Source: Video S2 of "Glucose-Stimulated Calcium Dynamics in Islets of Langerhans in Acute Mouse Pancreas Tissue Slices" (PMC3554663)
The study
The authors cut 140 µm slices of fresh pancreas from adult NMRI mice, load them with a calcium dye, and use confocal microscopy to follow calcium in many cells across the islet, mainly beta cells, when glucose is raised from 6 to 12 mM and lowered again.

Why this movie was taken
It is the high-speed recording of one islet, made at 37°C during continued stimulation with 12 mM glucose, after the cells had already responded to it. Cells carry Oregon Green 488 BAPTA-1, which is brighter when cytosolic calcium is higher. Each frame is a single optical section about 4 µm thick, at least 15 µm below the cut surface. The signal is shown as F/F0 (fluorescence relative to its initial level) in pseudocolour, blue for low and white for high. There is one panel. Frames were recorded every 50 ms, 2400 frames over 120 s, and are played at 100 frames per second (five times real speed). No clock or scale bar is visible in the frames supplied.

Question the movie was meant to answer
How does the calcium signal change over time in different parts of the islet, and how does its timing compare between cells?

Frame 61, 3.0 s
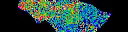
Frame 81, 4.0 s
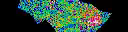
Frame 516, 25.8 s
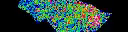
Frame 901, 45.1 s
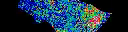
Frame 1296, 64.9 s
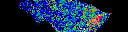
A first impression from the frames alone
The wave repeatedly halts at one fixed functional border, suggesting two excitable compartments. Seen: the active territory ends at nearly the same tissue position at 3.4, 6.8, 10.3, 48.0, 72.0, 96.0 and 113.1 s, with cells beyond still low. In waves that cross, core and upper-margin cells then rise within about 0.2 s. A smoothly conducting sheet would not be expected to give a repeated stop at one place followed by near-simultaneous firing. Inference: a line of weak connexin 36 coupling, a vessel or connective septum, non-beta cells, or two lobes joined outside the plane could form this border. Compression can straighten the edge, but should not choose the same anatomical position in so many waves.

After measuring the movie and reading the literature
Calcium waves stall, sometimes fail, at one border
In one slice of mouse pancreas, calcium waves paused at the same line across the islet before the far cells fired, and in 4 of 30 waves the core of the far group did not fire at all.

Untested first: no voltage, coupling, staining, full-rate data or second islet was available, so the cause of what follows is inference.

Beta cells in an islet are electrically coupled, so a burst starting in one place normally sweeps across as a calcium wave. The first reader thought the wave repeatedly halts at one border. I measured 30 waves in this one islet at 200 ms sampling.

The border is real. The leading edge lay within x=79.1-83.2 pixels in 29 of 30 waves. It is curved, does not follow the compression blocks, and the image does not shift. In the average of 21 full waves, arrival jumps by nearly half a second over about 9 um, an apparent 18-20 um/s, against roughly 150 um/s to the left. Beyond it, core and upper margin rose within 0.2 s in 20 of 25 timed waves.

'Halts' is usually a pause. In 26 of 30 waves the far core fired a median 0.64 s after the middle. In 4 of 30 (21.4, 91.3, 99.7, 112.7 s) it did not: rises were 91, 43, 16 and 0 units, against 283-455 otherwise and a quiet maximum of 77. The middle fired in all 30, and every one of 26 far-core onsets followed it.

Several measurements complicate a simple border. The upper far margin responded in two of the failed waves. At 83.4 s the core fired while the far tissue next to the border did not, and at 71.3 s that tissue was weak, so another route, perhaps out of plane, is possible. Three of four failures fall in the last seven waves, when upstream timing had changed. Recovery time and driving-wave size did not predict delay, and delay did not lengthen before a drop.

The best reading is low conduction safety into a well coupled far group (about 55%). A higher threshold in the far cells would look the same.

The source paper already plots the delay: Fig 5B shows this abrupt step and a uniformly late right-hand block, and Fig 5F a late cluster. The text gives one fitted speed, and I found no mention of a border or missed beats. The nearest paper I opened, PMC12709238, reports waves confined within spatial communities and communities that miss some oscillations. What remains is one islet's wave-by-wave evidence that the step in Fig 5B is also where 4 of 30 waves failed to fire the far core. Voltage imaging with coupling measurements across this line would separate weak junctions from high threshold.

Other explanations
(a) Higher threshold or lower glucose sensitivity in the far cells (wave block by threshold gradient): cannot be separated here; about 45%, not exclusive with the main reading.
(b) Out-of-plane or lower-margin path, or two lobes joined outside the plane: about 30%. For: the core fired without near-border tissue at 83.4 s and largely so at 71.3 s. Against: the upper margin responded in two failed waves, which suggests in-plane entry there. The lower far region is too noisy to decide (quiet maximum 104 against rises of 52-213).
(c) Changed upstream wave: 3/7 failures from 91 s against 1/23 before, with a shorter left-middle lead. The grouping is post hoc; leftward signals also dim late, so part of the lead change may be display. About 25% as contributor.
(d) Refractoriness: failures all followed 1.2-s core events (passing median 1.0 s), but many passes did too. Delay against previous delay rho=-0.43, p=0.02 with failures set arbitrarily to 2.0 s; passing waves only p=0.09. Nine predictors tested, none survives correction. Recovery time (rho=-0.09) and middle-wave size (rho=0.00) do not predict delay. About 15%.
(e) Two independent oscillators: under 5%, as 26/26 core onsets followed the middle.
(f) Codec, drift, bleaching, focus: under 3% for the border and failures, since full events at 95.5, 108.5 and 117 s alternate with failures. Clipping could hide a small subthreshold rise.
(g) Vessel, septum or non-beta cells: Fig 5A shows no obvious gap and Fig 5B draws adjoining cells; no stain.

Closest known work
Nearest opened: PMC12709238 (passages; Biophys J 2025). Same: at 8 mM glucose local waves stay confined within spatial communities, global waves cross several, and some communities miss some oscillations; bottlenecks proposed. Left as new here: one islet at 12 mM with the delay step, local speed and wave-by-wave failures measured at one site; I found none of this in the passages read.

PMC2585626 (Pedersen & Sorensen 2008): not available, known only by its citation in PMC3585390; title and citation indicate wave block from a threshold gradient. Differences not checked.

PMC3585390 (passages): slice networks; infers that wave velocities vary and cells conduct unequally; no fixed border in the passages.

PMC5743929 (passages): wave sizes vary, global waves dominate the plateau, outreach depends on metabolism and connectivity; no fixed border in the passages.

PMC9240343 (passages): bottlenecks between subregions proposed for human islets; subregional activity with ageing.

PMC6624746, PMC3855743 (passages): wave heterogeneity and delay maps; no intermittent block found in the passages.

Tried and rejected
Wenckebach-type lengthening before a drop: not seen; preceding delays were 0.64, 0.74, 0.41, 0.45 s. Predicting failure from wave size, width, period or recovery: no usable relation. Electrotonic decay into the far group in failed waves: signal falls from 0.28 at x=84 to 0.04 at x=96, but blur and clipping prevent a length constant. A strictly all-or-nothing far group: rejected, because of partial responses at 21.35, 71.33, 83.44 and 91.27 s. Unchanged driving wave: rejected, because the left-middle lead shortened from 91 s. Full-rate S2: not available. Video S1 as a repeat: too slow.

